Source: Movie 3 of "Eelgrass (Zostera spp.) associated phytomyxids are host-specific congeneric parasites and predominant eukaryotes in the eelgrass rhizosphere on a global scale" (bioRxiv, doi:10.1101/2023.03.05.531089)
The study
The authors collected eelgrass and dwarf eelgrass, examined their phytomyxid parasites (single-celled, living inside host cells) by light and electron microscopy, and compared their rRNA genes. In root hairs, the parasite's primary stages occupy swollen, elongated cells called root hair galls, in which secondary zoospores with two unequal flagella develop.

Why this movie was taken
It is part of the light-microscopy description of the root hair stage. It shows one root hair gall attached to a root, in a single transmitted-light view with no evident stain or fluorescent marker. The host is probably Zostera marina (the paper cites this movie beside a Z. marina image), but the movie itself is not labelled. For zoospore work, roots were kept in sterile seawater in the dark at 20°C for 24 h and viewed at 400-1000x; whether this applies here is not stated. Red arrows are present in the last frame but not the first; no legend explains them. Frame interval, duration and scale are not given.

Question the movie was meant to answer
What happens to the zoospores of a root hair gall over time, and where?

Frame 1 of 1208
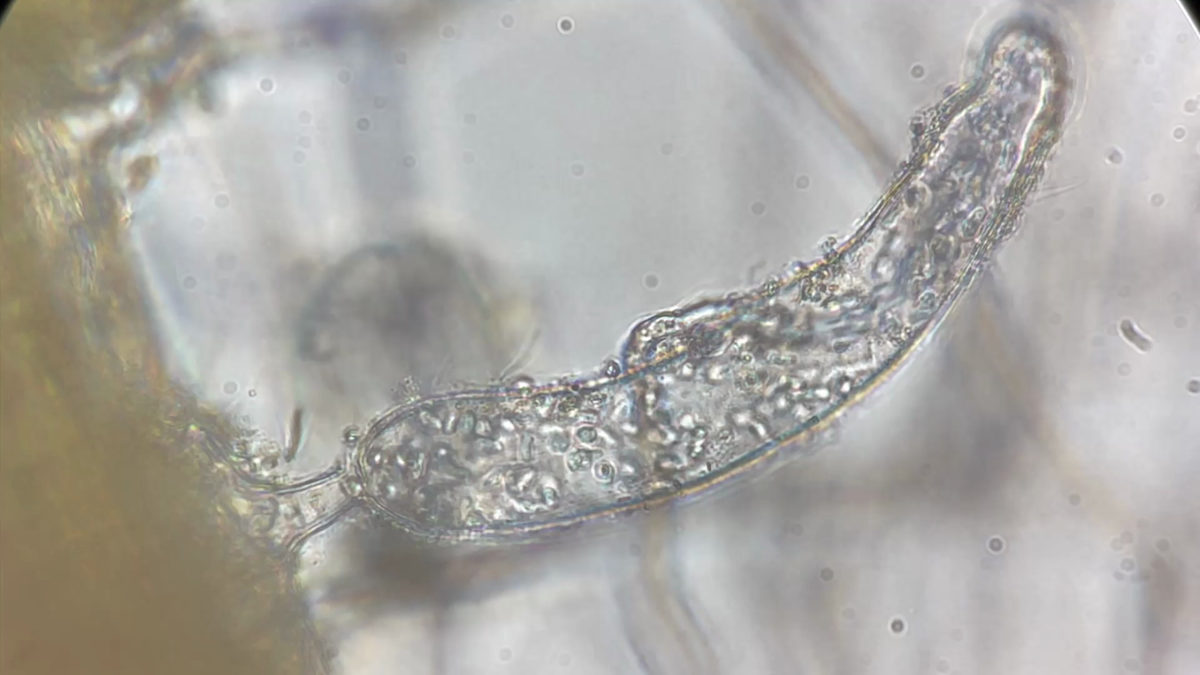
This is a single eelgrass root hair that a phytomyxid has turned into a gall, still joined to the root by a narrow neck. In related phytomyxids, a plasmodium grows in the infected root hair and divides into sporangia that yield flagellated secondary zoospores; in Plasmodiophora these can swim free in the lumen of the host cell [PMC7596292]. They must still get past the host wall, or deeper into the root, to start new infections. The movie asks whether, when and where they do this.

The parasite appears to be at a late stage, with cleavage largely complete: the swollen cell holds many separate, refractile round to oval bodies, probably zoospores, rather than one continuous plasmodium. A dark band crosses the gall near mid-length, but it continues as a blurred strand beyond the wall, so it is probably another root hair or fibre behind the gall. A small granular lobe bulges from the flank there, possibly another sporangium.

The gall's outline shows no obvious hole, but two bodies already sit on its outer face: an oval, about zoospore size, pressed against the basal flank, and a smaller one where the gall meets the neck. They could be zoospores just outside the wall, or epibionts like the filaments and specks around them. Flagella are not resolved, and one frame cannot show swimming.

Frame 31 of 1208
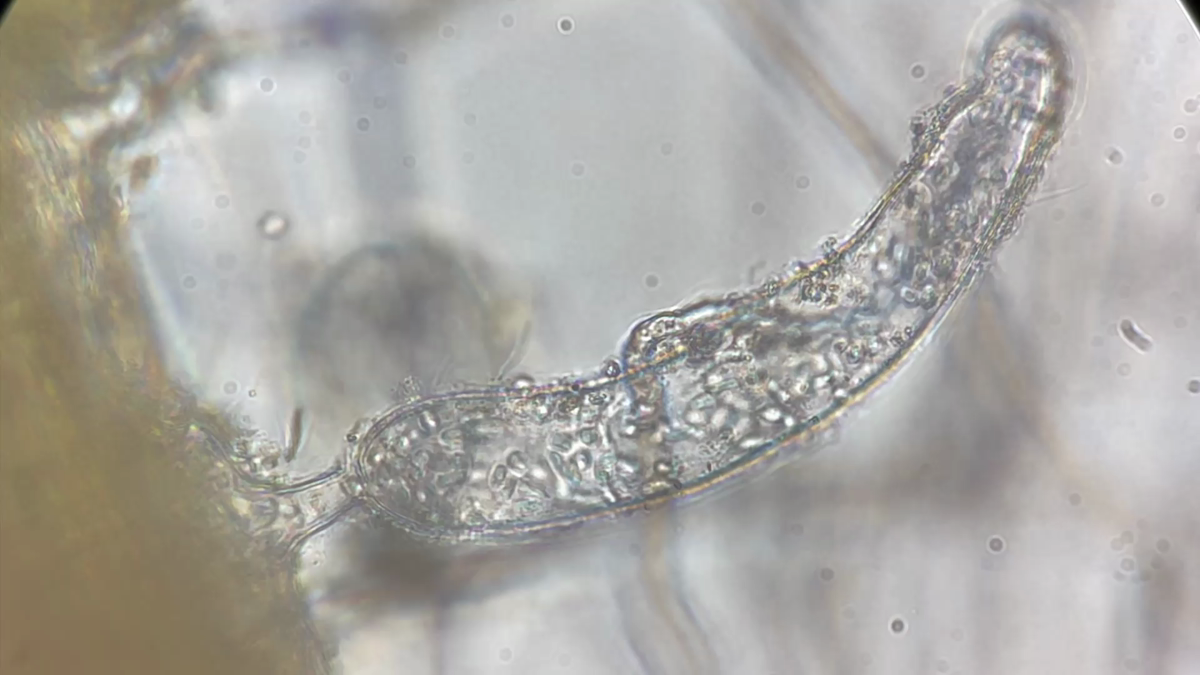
The zoospores are now visibly motile inside the gall. The refractile bodies change position and orientation at every step, from the neck end into the distal arm, while the gall wall, its surface epibionts and a granular cluster near the flank stay put. Stage drift or bulk flow would carry neighbours together, so this is probably swimming by flagellated zoospores, though flagella are still unresolved and some jostling may be passive. It strengthens the view that cleavage is complete and that they have room to swim.

The oval on the basal flank does not move at all. The body where the gall meets the neck does: it lengthens and slides up along the gall wall past a fixed surface speck, as a zoospore working free of a narrow opening would, although its emergence was not seen and a crawling microbe could look the same.

In the water between root and gall, a single refractile body follows a smooth curved path away from the neck. It swims, so it could be a zoospore already released, but its exit was not seen and another microbe is possible.

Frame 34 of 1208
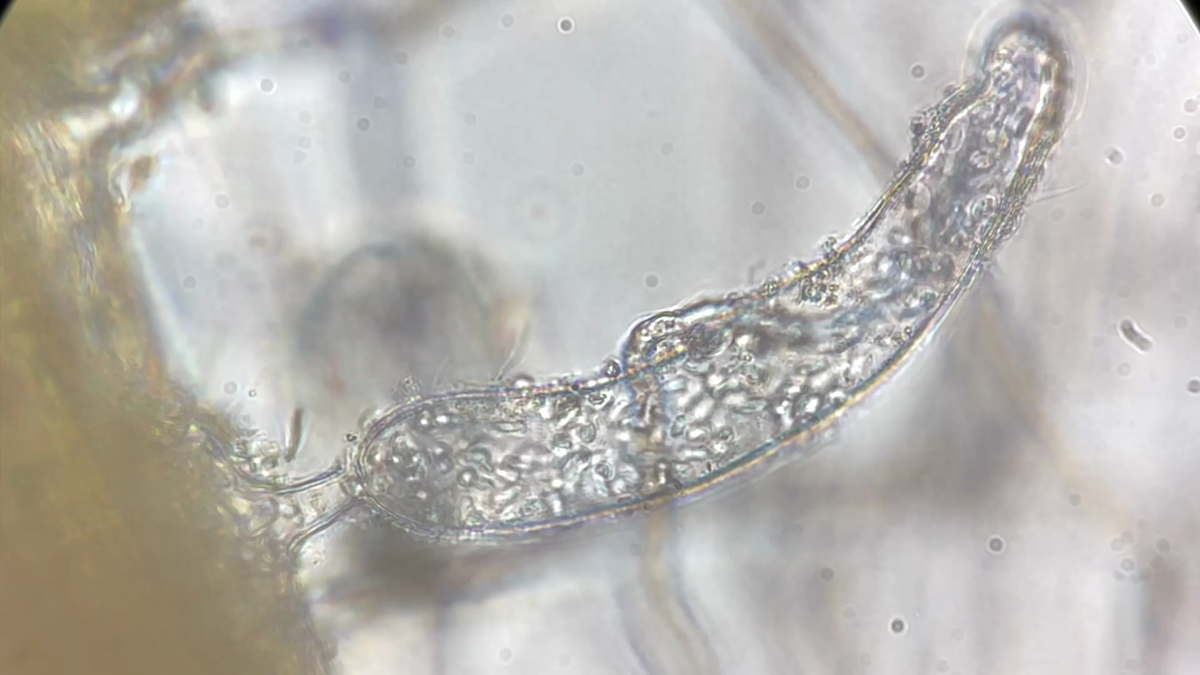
The zoospores keep changing places inside the gall, but this step cannot be used to judge how fast they swim. The whole field brightens at once between these two frames while the root, gall wall, epibionts and granular cluster keep exactly the same positions, so the recording was probably spliced or its settings changed here. Almost no zoospore inside can be matched across the join. Distinct oval bodies fill both the basal part and the distal arm, supporting separated zoospores throughout rather than uncleaved plasmodium.

The oval on the basal flank is still in the same place across the join, so the time missing is probably short, or that body is fixed there. The body near the neck has moved farther up the gall wall, continuing in the same direction.

The swimmer between root and gall is no longer in view, as expected of a motile cell, while other particles outside stay put. Its identity remains unknown.

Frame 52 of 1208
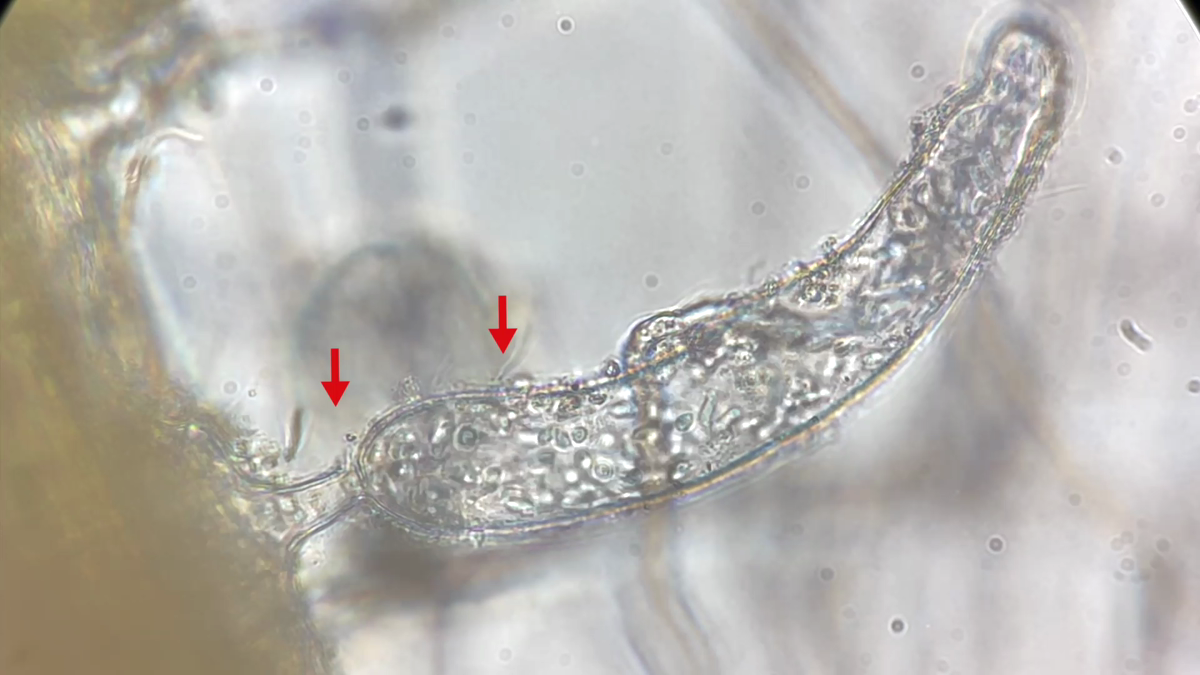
The zoospores keep swimming in a gall that is still full, and one outside cell leaves the neck end. Since the change in brightness, the zoospore pattern is almost completely replaced within three frames, whereas before it about two fifths of the pattern survived that step. The wall and granular clusters are as still as ever, so the playback has probably become faster, and speeds before and after should not be compared.

The elongated body that was sliding up the wall from the neck is gone within a few frames, leaving only the fixed speck. That fits a released zoospore swimming off, though its earlier passage out of the gall was not recorded. The oval on the basal flank remains in place. On the opposite wall, near the neck end, a small body begins to swell from the outer face, perhaps another zoospore coming through.

The authors' arrows now fade in over the neck corner and the basal flank, the two places where bodies already stood outside the wall. A blurred body also travels through the water beyond the gall, its origin unknown.

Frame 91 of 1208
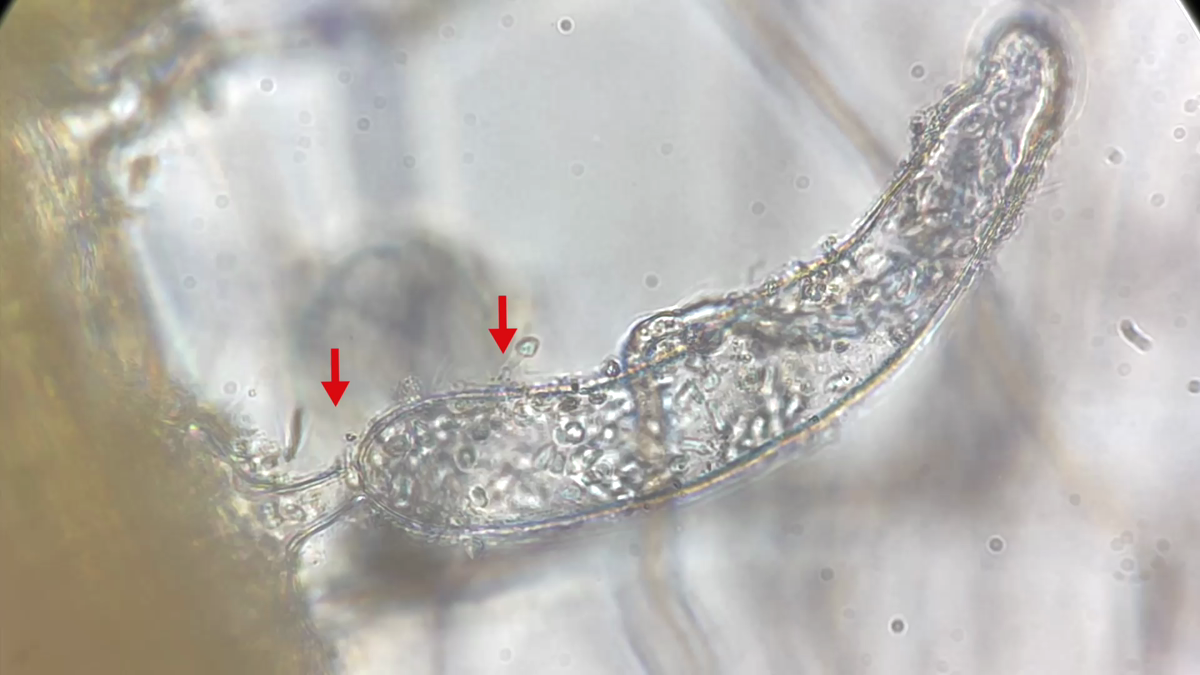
A zoospore lets go of the gall's flank and swims off along it. The oval that had been pressed against the wall beside the flank arrow since the first frame starts to rock, lifts off at about frame 70, and from then on that spot is bare. A cell of the same size then shows beside the arrow, farther along the wall and just off it, and is now a clear oval in open water. These positions fit one released cell turning about near its point of departure, although separate cells cannot be excluded and the passage through the wall took place before it could be seen.

On the opposite wall near the neck end, the small body keeps growing outward to about zoospore size, which suggests a second opening that carries no arrow. At the neck corner only the fixed speck remains.

Inside, zoospores swim throughout the gall and appear on both sides of the dark mid-length band. The gall keeps its shape and shows no obvious depletion, arguing against a sudden burst.

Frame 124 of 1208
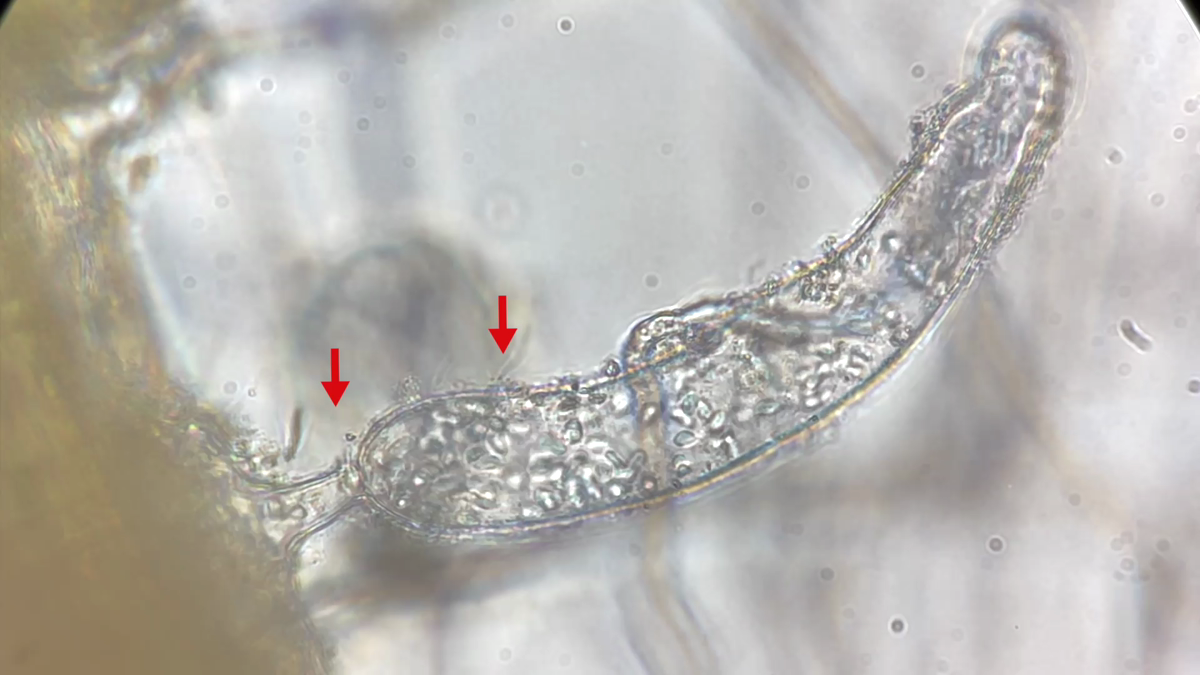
A second zoospore-sized cell now leaves, this time from the wall opposite the flank arrow. The body that had been swelling there detaches at about frame 94, hangs just off the wall for a few frames and is gone by frame 106, leaving the wall bare. Slow growth at one point followed by sudden departure is what a zoospore squeezing through a small opening would do, and an epibiont would not.

The free oval beside the flank arrow is gone early in the interval. Later a refractile body appears briefly nearer the root, and now a faint, out-of-focus ring lies beyond the flank arrow; neither can be linked to the gall. Nothing new emerges at the flank or neck arrows, so release is sparse and intermittent.

Inside, zoospores keep swimming and the gall remains well filled. They crowd the basal part, while a paler gap opens just distal to the immobile granular cluster, more likely redistribution than emptying. The oblique strand persists as oval bodies change around it, fitting a fixed fold or remnant membrane, though it may still restrict passage.

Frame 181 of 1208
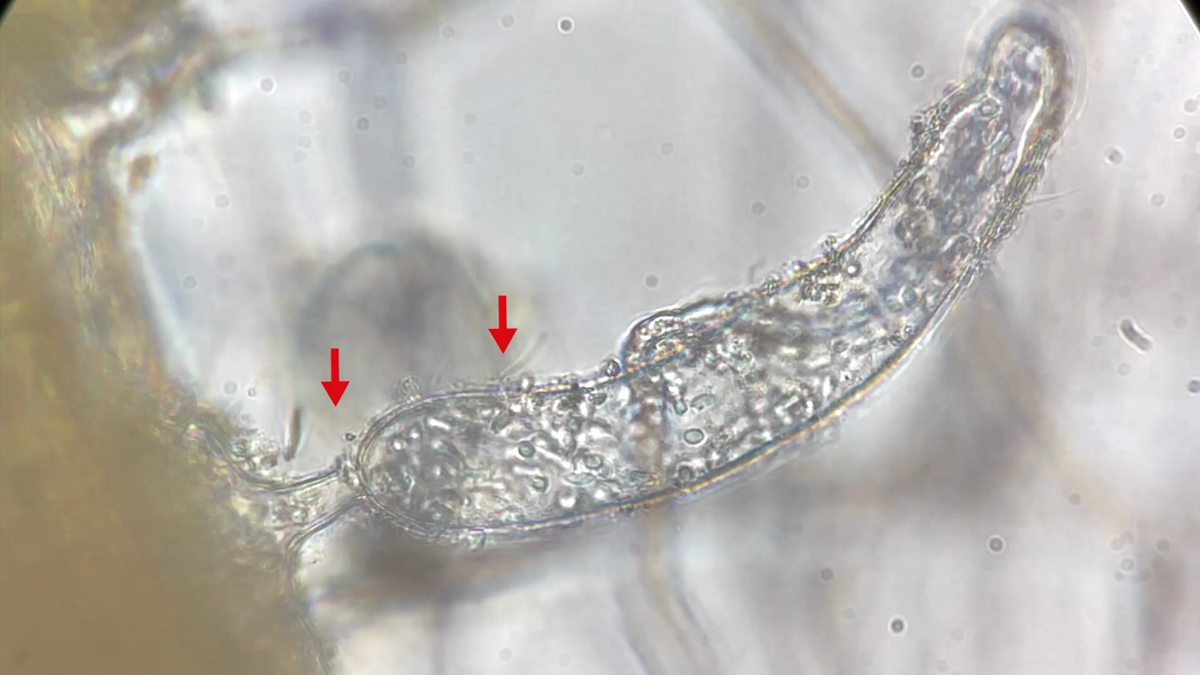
A zoospore has started to squeeze out through the wall beside the flank arrow. From about frame 148, bright cell material gathers against the inner face of the wall there. A thin bright line then crosses the wall, and from about frame 163 a small cap swells on the outer face at exactly that point, growing steadily to the end of the interval. Inner body, narrow bridge and outer cap in line are best explained by a cell passing through a pore narrower than itself. A separate cell that appears off the wall nearer the flank lobe around frames 151-157 is free and soon gone, so it is a swimmer rather than part of this exit.

A new body is also growing on the opposite wall, at the same point the last one left from. Nothing emerges at the neck.

Inside, clear patches open and refill: the region just distal to the mid-gall band was crowded moments ago and now has a gap around a few ovals, so local density is a poor measure of emptying. A second small granular patch stays fixed, probably residue left after cleavage. The distal arm's contents also rearrange.

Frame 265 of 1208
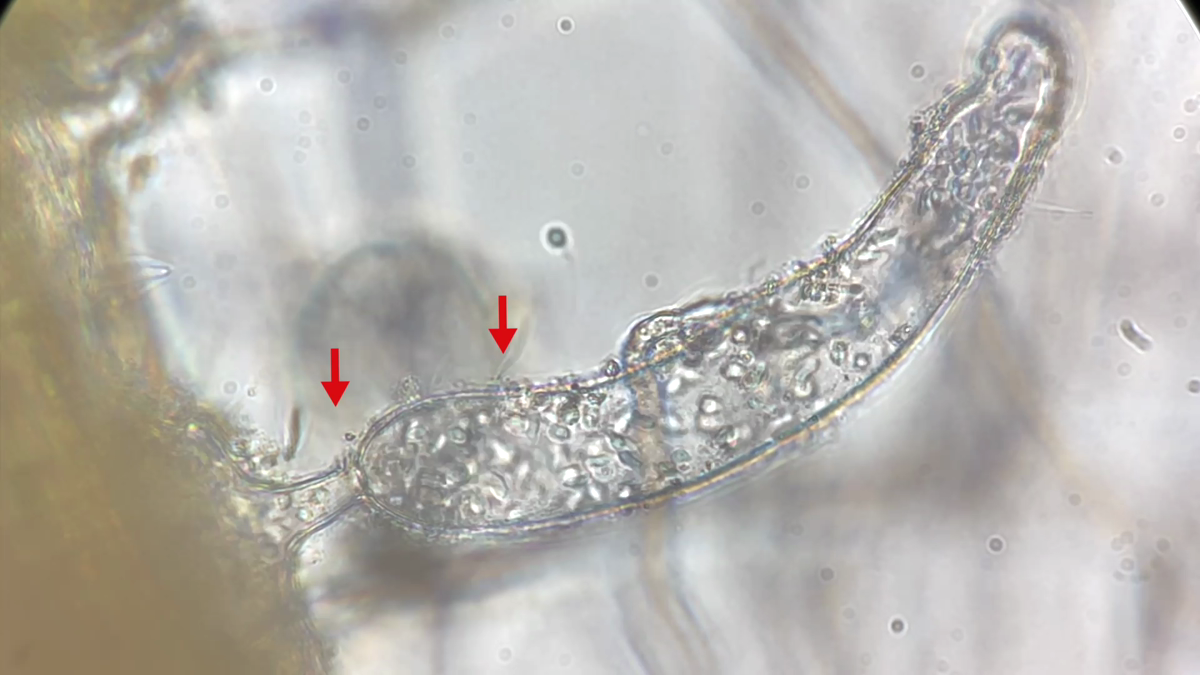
The zoospore that was squeezing out beside the flank arrow completes its exit and swims away. Its outer part grows to full size, tilts and rocks at the wall, and it stays held there until about frame 259. Three frames later the spot is empty and a stretched body lies along the wall just beyond. Now a round, refractile body with a faint trailing line, perhaps a flagellum, stands in open water off this flank. That is probably the same cell, although the steps between frames are too long to prove it. From first cap to departure the exit took nearly 100 frames, so the wall, not swimming speed, probably sets the pace.

On the opposite wall, the second body swells, comes loose at about frame 202 and is gone soon after frame 211. Another free cell loops between the flank lobe and the arrow around frames 202-217 without joining the wall.

Inside, zoospores keep swimming. Ovals in the middle region are separated by more clear fluid, while the distal arm shows many distinct bodies, which is probably redistribution. The neck contains small rounded bodies, perhaps zoospores or host granules. The gall keeps its shape, so there is no sign of bursting.

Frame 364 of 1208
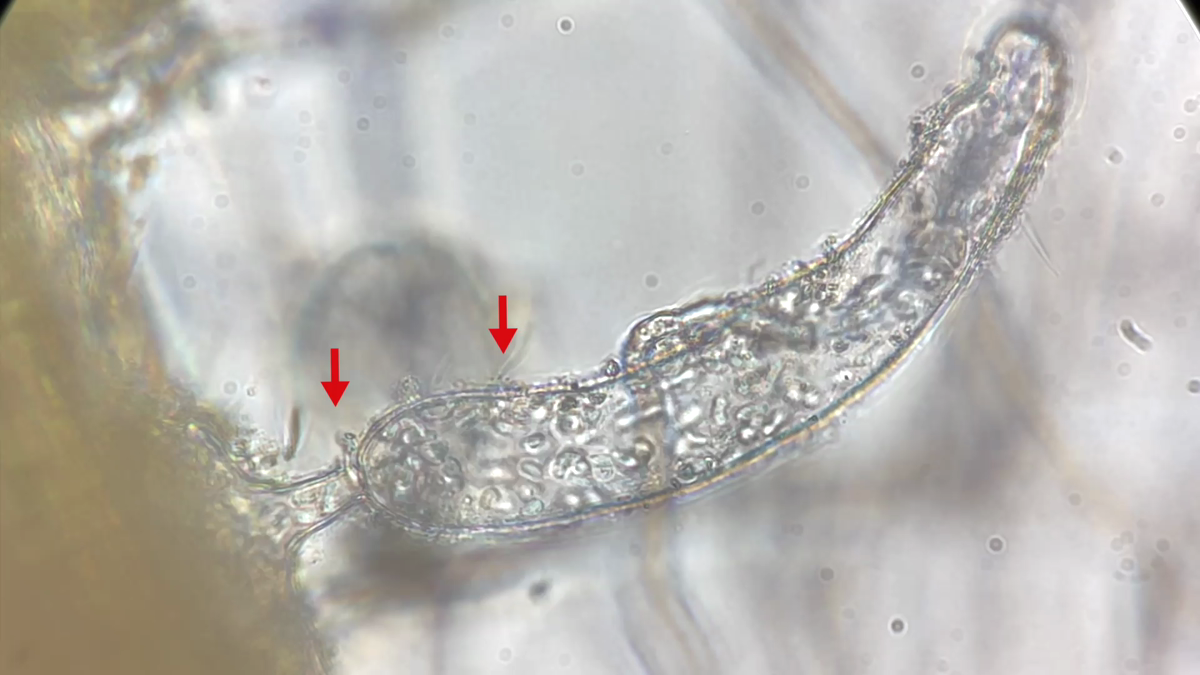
Zoospores are leaving through the flank one behind another, and the neck end has begun to release them too. Beside the flank arrow, the next cell follows almost at once: a cap shows outside by about frame 271, grows, then stands up from the wall and bends from side to side around frames 300-322 as if pulling its last part free. It breaks away at about frame 346 and is gone by frame 352. A free cell passes close by at frame 286 without entering.

At the corner where the gall meets the neck, bright cell material inside the gall-ward end of the neck joins a body growing outside around frames 283-300. The outer body enlarges and creeps up the gall wall to the fixed speck by the end. This fits slow passage through a second arrowed opening, with cells coming from the neck side of the gall.

Inside, basal zoospores gather toward the neck end, leaving clearer fluid beyond, while the distal arm alternates between distinct bodies and haze. With earlier gaps having refilled, neither shows net emptying. The oblique strand keeps its course while elongated bodies move around it.

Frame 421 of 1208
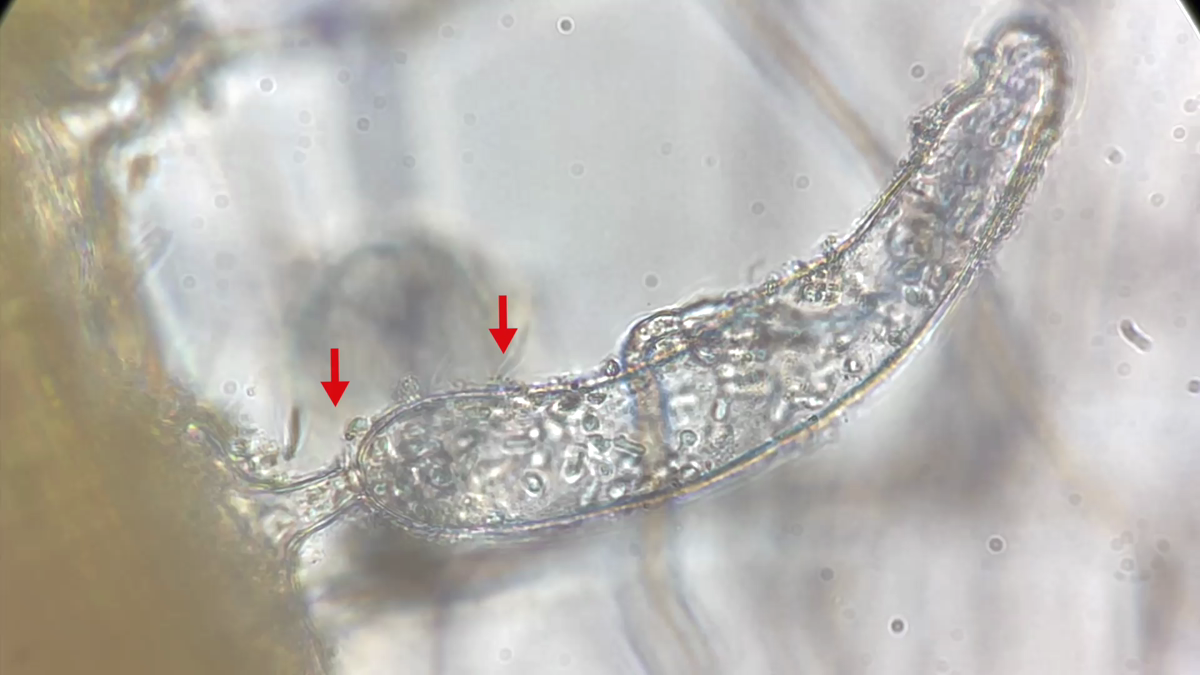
The zoospore leaving at the neck end is now outside but still held at the wall. It creeps up past the fixed speck, its trailing part no longer fills the corner between neck and gall, and it rounds up into a clear oval about the size of the zoospores inside. Because the same body can be followed from the corner outward without a break, it is probably one zoospore emerging rather than a new arrival or an epibiont turning into view.

The flank exit is bare throughout. A dark, blurred cell appears once near the wall toward the flank lobe and is gone again, a passing swimmer. The opposite wall is quiet too, so release is not continuous: each opening has long idle periods even though zoospores crowd the inside.

A tiny speck beyond the distal arm only creeps along before vanishing, a reminder that some outside particles merely drift.

Inside, zoospores keep swimming. Oval bodies replace haze in the distal arm, while the oblique strand and the granular cluster keep their places. The gall still looks full and keeps its width.

